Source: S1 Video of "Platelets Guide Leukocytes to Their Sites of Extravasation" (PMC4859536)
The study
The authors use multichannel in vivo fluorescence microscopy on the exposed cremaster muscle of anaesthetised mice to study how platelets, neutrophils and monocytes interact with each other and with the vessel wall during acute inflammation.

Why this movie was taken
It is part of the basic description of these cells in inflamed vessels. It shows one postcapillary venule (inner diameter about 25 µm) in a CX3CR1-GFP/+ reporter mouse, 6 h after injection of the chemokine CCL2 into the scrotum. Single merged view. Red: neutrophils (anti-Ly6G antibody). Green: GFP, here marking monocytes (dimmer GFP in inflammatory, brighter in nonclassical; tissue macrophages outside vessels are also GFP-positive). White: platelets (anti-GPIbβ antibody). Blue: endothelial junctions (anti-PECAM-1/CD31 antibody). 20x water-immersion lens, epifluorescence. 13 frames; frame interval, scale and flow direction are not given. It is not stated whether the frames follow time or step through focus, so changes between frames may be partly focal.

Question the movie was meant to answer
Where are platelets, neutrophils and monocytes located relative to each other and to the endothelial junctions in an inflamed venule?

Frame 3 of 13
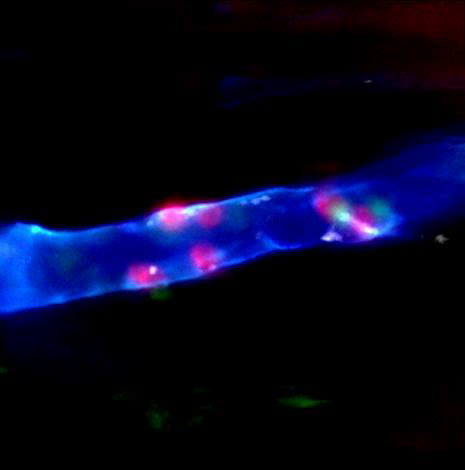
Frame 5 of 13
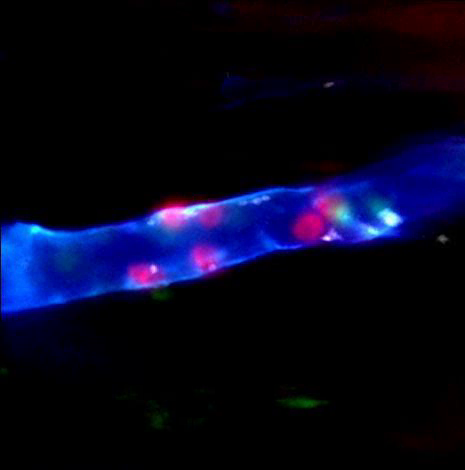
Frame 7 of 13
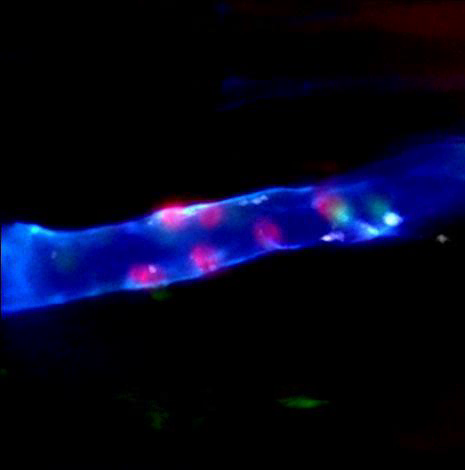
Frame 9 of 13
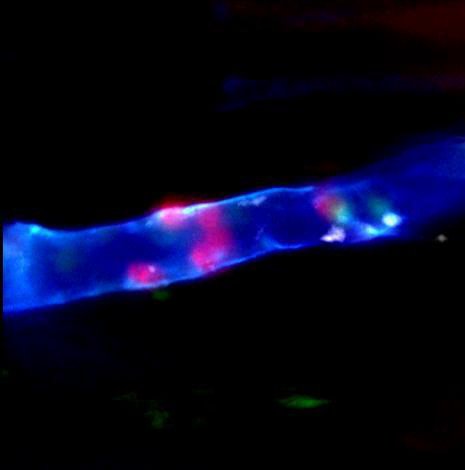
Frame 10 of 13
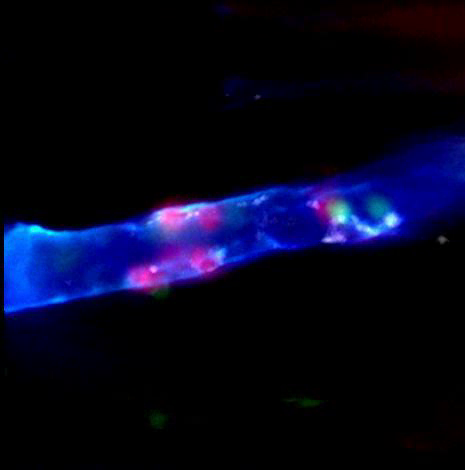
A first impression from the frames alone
Platelets may be deposited beside a wall-held monocyte within one frame of a neutrophil passing. Seen: no compact mass lies at this edge in frames 1-2. The neutrophil overlaps the far GFP cell in frame 2 and the strand in frame 3. In frame 4 a bright GPIbβ mass sits there, and it holds place and brightness to frame 9. The elongated tissue GFP cell and the extravascular speck keep their brightness in frames 1-9, so this gain precedes the clear focal shift. Inference: the passing neutrophil handed platelets over, swept strand material upstream of itself on recoil, or coincided with an aggregate arriving from the blood. If cell-to-cell handover occurs, rolling neutrophils could seed platelets on monocytes. One event cannot separate this from coincidence.

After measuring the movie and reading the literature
Platelet clump lands after neutrophil passes; handover unsupported
In one inflamed mouse vein a clump of platelets appears beside a stationary monocyte-like cell just after one neutrophil has passed, but that neutrophil showed no platelets on approach and the spot was still empty once it had moved on, so the clump more likely arrived separately.

Two limits come first. This is one event, and the tests that would settle it, simultaneous colour capture over many neutrophil passages beside monocytes, cannot be run on these files; only six platelet events beside GFP cells were found in S2 and S4.

What is seen: a compact platelet-coloured mass, absent in frame 3, is present in frame 4 at the upstream edge of a wall-held GFP cell. Red and green rise together in one disc. It keeps its place within 2 px to frame 9, with area varying from 146 to 223 px. Tissue GFP and the extravascular speck do not step at that moment, so focus is an unlikely cause, although blue sharpness in the left vessel does step, unexplained. The observation is confirmed.

Handover by the neutrophil is not supported. On approach it shows no platelet signal: lowest-channel maximum 7, against 51-148 for free platelet particles. It covers the site in frame 2. By frame 3 it is about 30 px downstream, yet green at the site is unchanged; by frame 4 it is about 66 px away. Cargo left on contact should already show in frame 3. The loophole is timing: one camera with LED switching suggests sequential channels (inferred). Upstream recoil of the strand is also weak: its box loses 4.0k green units at 3->4 while the mass box gains 20.4k.

Platelets also accumulate without a neutrophil. Another patch of the same cluster brightens in frame 9 with the neutrophil about 114 px away. In S2, S3 and S4, 8 of 24, 2 of 9 and 25 of 81 new spots had no neutrophil nearby. Spots following a departing neutrophil numbered 0 of 24, 0 of 9 and 15 of 81, within time-shifted ranges, though S4 sits near its upper limit. Beside GFP cells, 1 of 6 followed a neutrophil and 3 of 6 had none.

The best reading, about 70% and inferred, is a blood-borne aggregate catching on an existing platelet-leukocyte cluster; free particles do travel in this field, but none was seen arriving. Whether the mass binds the monocyte, wall or strand is untested.

The paper reports the reverse, rolling cells taking up adherent platelets, and static platelet-iMO colocalisation. Its synopsis draws no handover. Elsewhere, about 85% of wall platelets sat on adherent neutrophils. What remains new is one time-resolved arrival of a known kind.

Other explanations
1. Cargo handed over by the neutrophil (about 8%). For: timing; path over the site in frame 2. Against: no platelet signal before contact and no added green at the site in frame 3. Survives only if the platelets were dim or hidden, or channel timing misleads. My intended control on two adherent neutrophils was poorly placed and uninformative, so the detection floor rests on free particles.
2. Strand material dragged or recoiling upstream (about 8%). For: the neutrophil overlaps the strand in frame 3; strand-box green falls 104.9k->91.4k over frames 1-4. Against: only 4.0k of that is lost at 3->4, when the mass box gains 20.4k; strand mean red is 109 in frame 1 and 112 in frame 4; it needs movement against the neutrophil's direction.
3. Passage altered flow or stickiness so that a blood-borne aggregate lodged (about 8%). Untestable from one event; S2-S4 time-shift controls show no general excess.
4. Focus or registration artefact (about 6%). For: the sharpness step at frame 4. Against: tissue GFP and speck stable, gain confined to one disc.

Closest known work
Nearest is the source, PMC4859536 (opened). Same: platelets colocalise with adherent iMOs in CCL2 venules, with stills of a platelet spot on an iMO. Differs: static colocalisation and platelets already adherent before capturing leukocytes; no time-resolved arrival, no deposition by a passing neutrophil.
PMC10144907 (opened). Same: in LPS-inflamed mesentery about 85% of wall platelets sit on firmly adherent neutrophils, and neutrophil depletion lowers platelet adhesion. Differs: neutrophils, not monocytes; no handover in the passages read.
PMC5116072 (opened): activated platelets adhere to intravascular neutrophils; lung infection, vesicle transfer.
PMC6255980 (review, opened): platelet-leukocyte and Kupffer contacts.
PMC4280847 was not available; PMC2772164 was seen only in a reference list.
Left as new: one time-resolved arrival beside a wall-held GFP cell, a detail of a known association.

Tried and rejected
A whole-cluster green budget was set aside because it fluctuates by up to 18k without an event. The first event detector counted S2's duplicated frames (182 of 239) and was replaced by unique frames. Its events still include focus and display jumps. The monocyte-adjacent subset was then run but gave only 6 events. Adherent-neutrophil positive-control discs missed the platelet dots. Blue sharpness disagreed between regions, so it does not prove fixed focus.

